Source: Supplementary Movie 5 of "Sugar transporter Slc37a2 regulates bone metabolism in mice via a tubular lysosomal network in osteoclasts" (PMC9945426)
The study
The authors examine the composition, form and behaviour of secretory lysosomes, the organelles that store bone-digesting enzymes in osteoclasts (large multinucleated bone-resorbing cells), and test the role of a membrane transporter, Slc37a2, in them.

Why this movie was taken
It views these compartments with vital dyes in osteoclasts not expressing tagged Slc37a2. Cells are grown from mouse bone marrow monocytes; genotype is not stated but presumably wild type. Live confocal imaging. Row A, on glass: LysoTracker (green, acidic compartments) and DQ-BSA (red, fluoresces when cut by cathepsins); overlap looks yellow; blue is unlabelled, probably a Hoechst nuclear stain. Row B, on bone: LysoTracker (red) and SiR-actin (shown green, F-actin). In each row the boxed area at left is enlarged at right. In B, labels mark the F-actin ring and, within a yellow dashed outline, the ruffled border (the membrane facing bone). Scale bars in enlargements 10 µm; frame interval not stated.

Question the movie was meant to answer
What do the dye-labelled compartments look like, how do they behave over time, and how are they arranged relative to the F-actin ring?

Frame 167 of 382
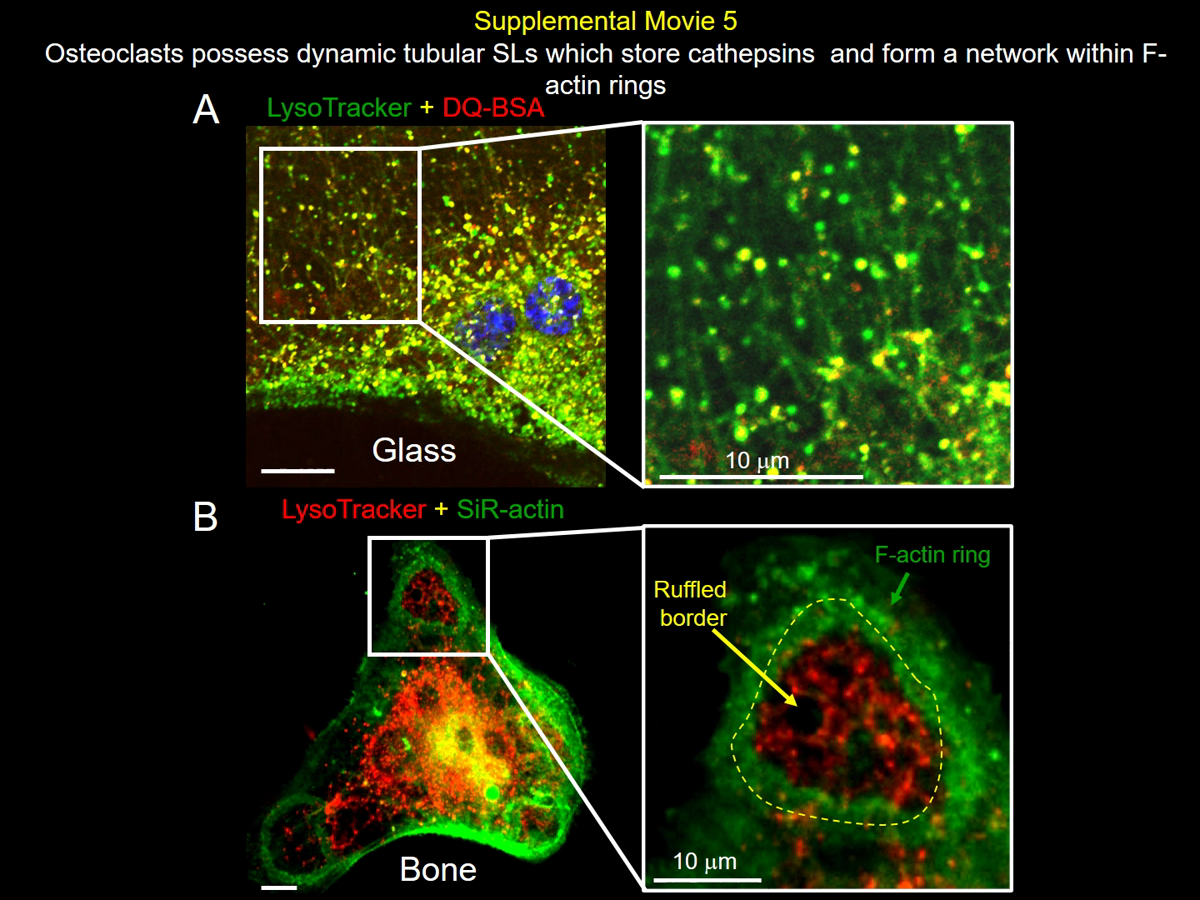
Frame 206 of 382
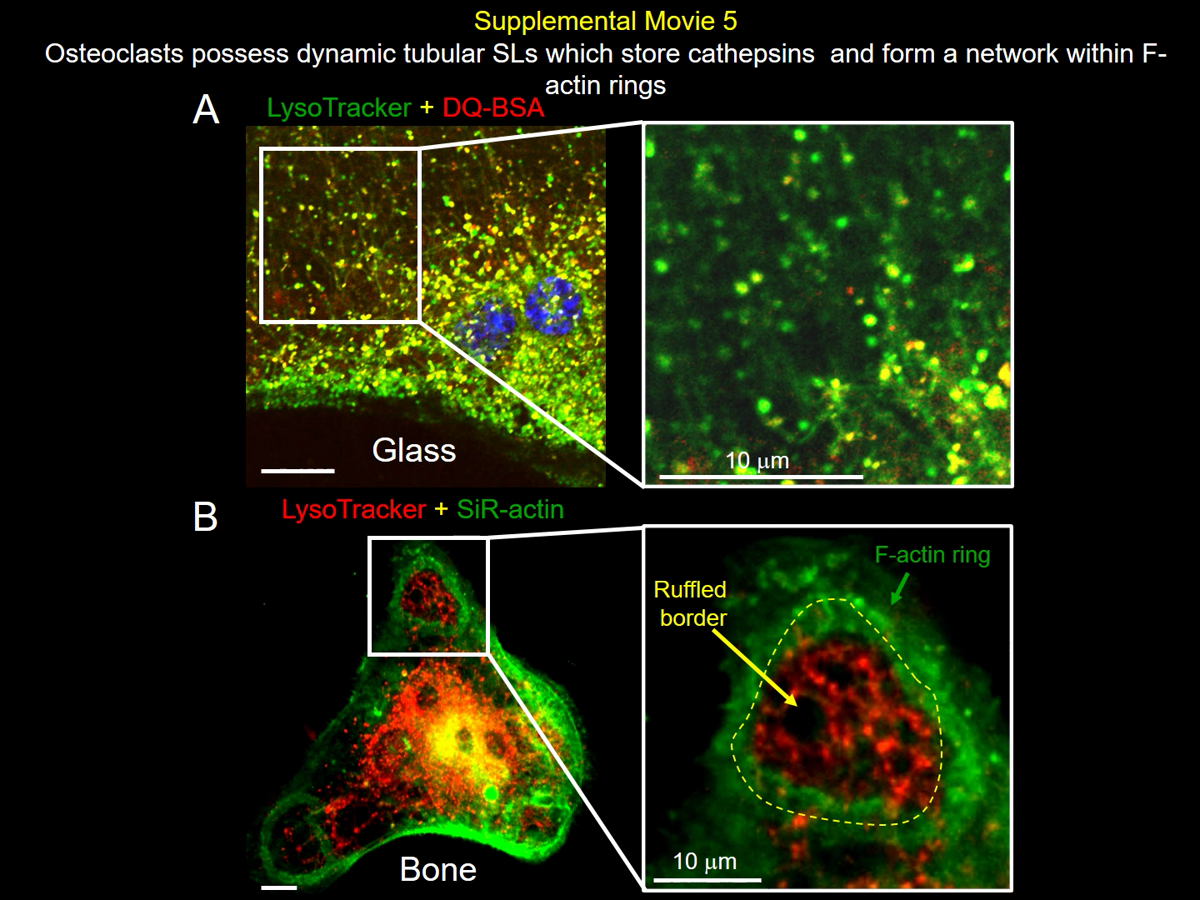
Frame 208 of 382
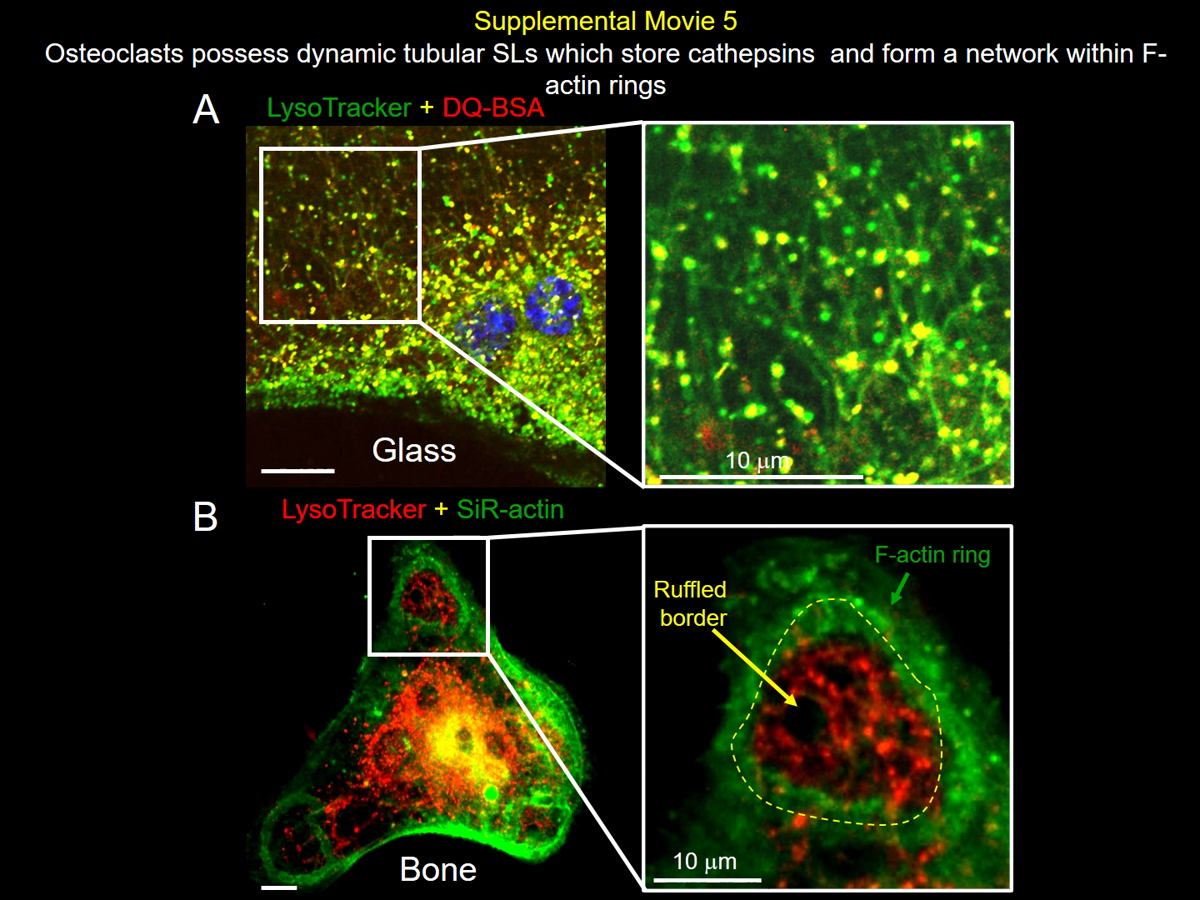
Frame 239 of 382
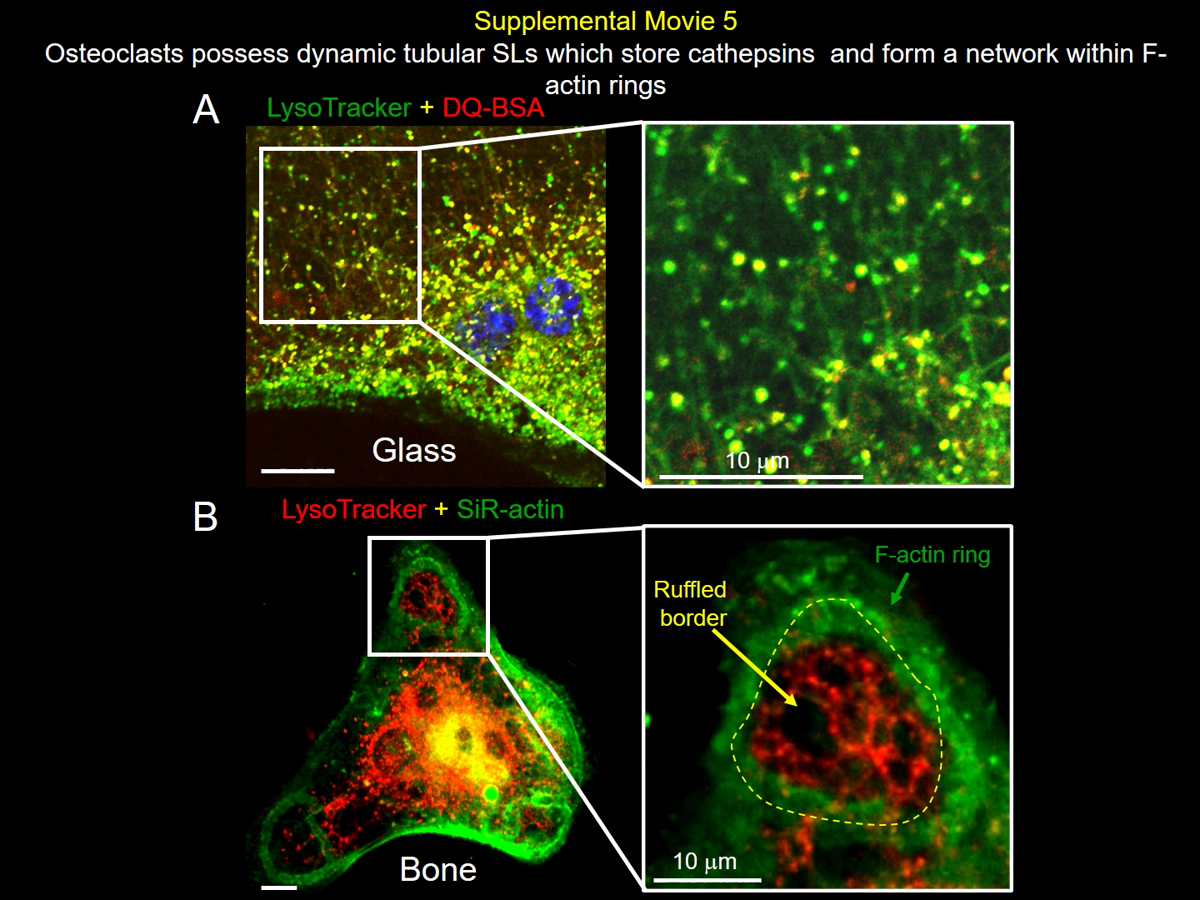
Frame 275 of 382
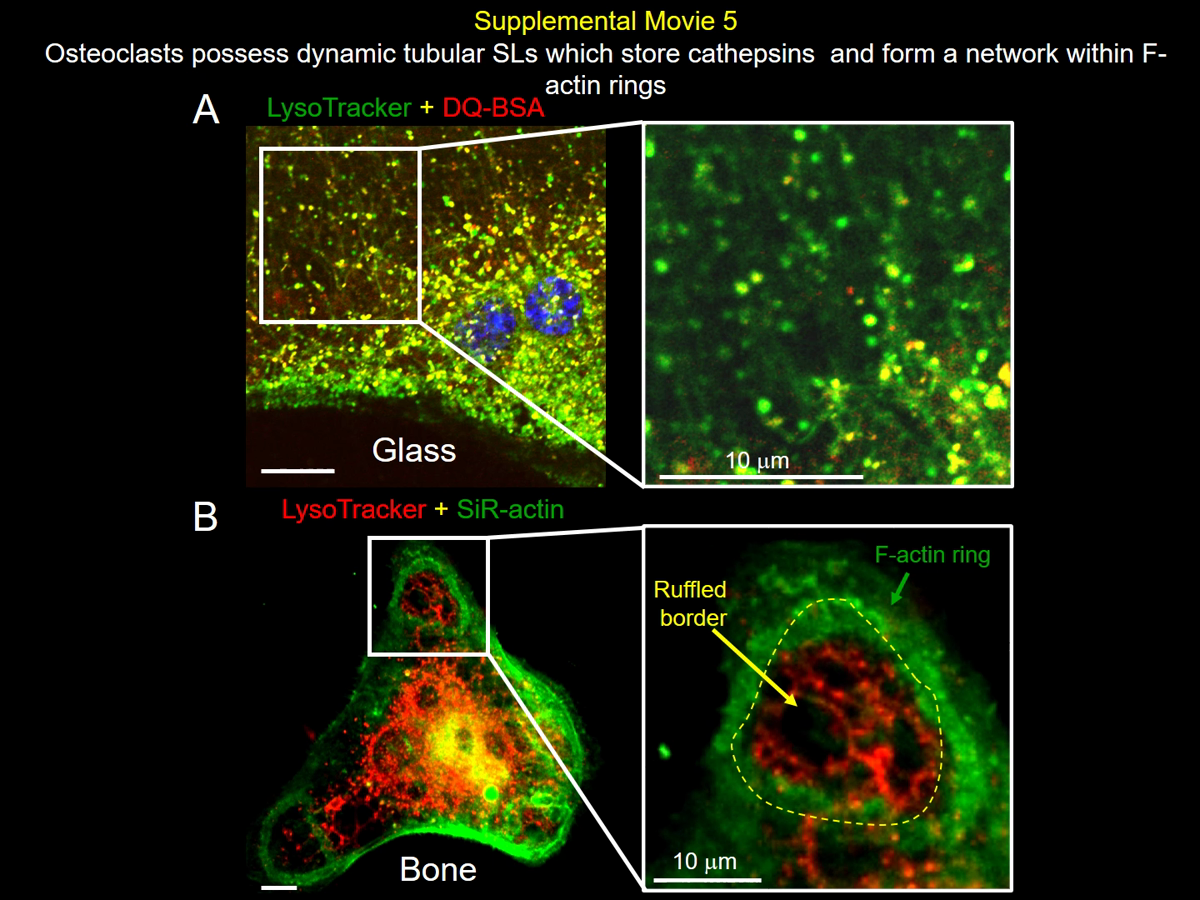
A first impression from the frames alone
One rounded acid-poor space in the acidic network grows steadily while the smaller loop above it stays nearly constant. Seen: a smooth LysoTracker-poor gap widens gradually from about 3.5 to 5.5 µm, while the upper loop stays near 2–3 µm. Acidic strands thin along its upper edge and are displaced toward the cell-body margin. Inference: growth at one gap and not the other argues against a uniform focus change. It could be a swelling vacuole (for example one carrying resorbed material), a deepening pit or ruffled-border invagination, a tubule-free membrane domain, or a nucleus descending into the plane. Nothing in the movie labels any of these, and the background does not predict a growing gap.

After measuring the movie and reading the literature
Holes in an osteoclast's acid network reshuffle
In the one bone-eating cell filmed, one dark hole in the network of acidic compartments inside one actin ring grew four- to five-fold in area while a second hole opened and two earlier ones filled in, which looks like reshuffling of the network, although what fills the holes, and how deep they go, was not recorded.

Two limits come first: this is one actin ring in one cell, and there is no z-stack, membrane, nuclear or fluid label, so what fills the gap cannot be told.

An osteoclast digests bone inside a closed actin ring, where acidic secretory lysosomes gather to feed the ruffled border. The first reader saw one dark rounded space in that network grow while the one above stayed constant.

The growth is there. The main gap goes from 9-11 to 37-50 µm² between frames 150-165 and 330-344 at three thresholds, about 3.4 to 7-8 µm across. The claimed contrast is weaker: 3 of 3 tracked gaps enlarge, the upper loop about 1.4-fold and a right-hand gap from about 1 to 16 µm².

Earlier frames change the meaning. Two large acid-poor areas, up to 46-48 µm², fill in. The acid-poor fraction of the lumen falls and partly recovers at all three thresholds, least clearly at the highest (0.65, 0.49, 0.60). A left-lower pocket partly reopens where the main gap expands. Against a single story, early filling coincides with contraction of the ring and may be squeezing.

Focus must be faced. A field-wide oscillation, present even in an off-cell smear, modulates gap area and acid-poor fraction. Taken as a focus dither, it changes main-gap area at most about 1.2-fold and predicts 0.85-1.24-fold from drift, against about five-fold seen. It does not explain early closure either. But it is assumed to be focus, smear and ring drift in opposite directions over the long term, and local cell-height change is untested.

The best reading is remodelling of the acidic mesh (about 0.45), with a swelling neutral vacuole and a local height change each about 0.2. The early gap is smooth and nearly void of both dyes, as a vacuole would be, but it later becomes irregular and joins a neighbour. Similar spaces elsewhere in the cell are seen by eye only; tracking them failed twice.

The nearest opened paper is the source itself. It calls the network dynamic and uses the movie to show tubules in untagged cells. Fig. 4 and Supplementary Fig. 4 do not measure gaps; panel 4c apparently shows this cell earlier, with dark spaces and a plot of intensity only. Neither of two other movies gives a clean repeat. The literature opened covers uptake at the ruffled border, not this.

Verdict: a real change in one plane of one ring, most simply an instance of known network dynamics.

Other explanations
(1) Swelling non-acidic vacuole, about 0.20. FOR: round, nearly void early, near-monotonic growth; Movie 1 shows that large dark compartments with an Slc37a2 rim occur in osteoclasts (1 cell, on glass). AGAINST: irregular at 225-300, merges with a neighbour, partly reoccupies an earlier pocket; no membrane marker.
(2) Focus or local cell-height change, about 0.20. FOR: a field-wide oscillation with a 10-image period occurs even in an off-cell smear (fast r 0.87 with the lower-right ring); gap area and low-red fraction follow it; the smear dims over time. AGAINST: the oscillation alters main-gap area only 1.08-1.19-fold and predicts 0.85-1.24-fold against 4.9-5.0 observed; it predicts 0.95-1.12 against 0.49-0.75 for lumen closing and 0.90-1.11 against 1.19-1.68 for reopening. WEAKNESSES of this test: that the oscillation is a focus change is assumed; smear and ring move together fast but in opposite directions slowly, so they are not one clean focus axis and predict opposite signs; the slow ring change (14.9) slightly exceeds the oscillation's range (13.2), so it is extrapolated; a local height change is not tested. At the highest threshold the predicted reopening (1.09) is not far below the observed 1.19.
(3) Nucleus entering the plane, about 0.08. FOR: final size is within the range of nucleus B (about 26-56 µm², noisy) and growth levels off. AGAINST: small start, irregular mid-way; nucleus B keeps green 35-46 against about 6 in the gap, weak because of haze over the thick body.
(4) Deepening pit, ruffled-border invagination or tubule-free membrane domain, about 0.07. FOR: inside the ring. AGAINST: similar spaces are seen outside a ring by eye. Untested.
(5) Bleaching or display scaling: rejected; inset red rises 42 to 49 and growth holds at three thresholds.

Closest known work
Nearest, opened: PMC9945426 (source). Same cell, dyes and movie; reports a dynamic tubular lysosomal network concentrated inside actin rings. Left as new: measured opening of 2 spaces and filling of 2 others in 1 ring.
PMC3424527 (opened, passages): endocytosis from the ruffled border by fluorescent dextran in resorbing osteoclasts on dentine. Supplies the tracer missing here; no gap growth in the passages read.
PMC6114073 (opened, passages): review of ruffled-border fusion and uptake zones and transcytosis; would allow a vacuole reading; no live gap growth in the passages read.
PMC10135754, PMC9255968, PMC8042231 (search openings only, not opened): related context on lysosome trafficking, sealing-zone actin and pit-to-trench movement. Eight searches returned no closer case; they match titles and abstracts only.

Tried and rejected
Connected-component thresholding leaked through necks at higher thresholds; replaced by radial tracking. The right-hand gap seeded at a wrong frame failed; repeated backward in time. Tracking of the left-lobe and lower-right gaps failed in a check and again in a check (switched objects; 10-100% of rays hit the limit), so apparent left-lobe rho of 0.51-0.79 is not used. Nuclear areas were too noisy for a z-control. Fixed left-panel point intensities missed the left gap and clipped the bead. First difference run ran out of memory. Loops and splices checked: none inside the window. Extending the oscillation test to early closure did not explain it.

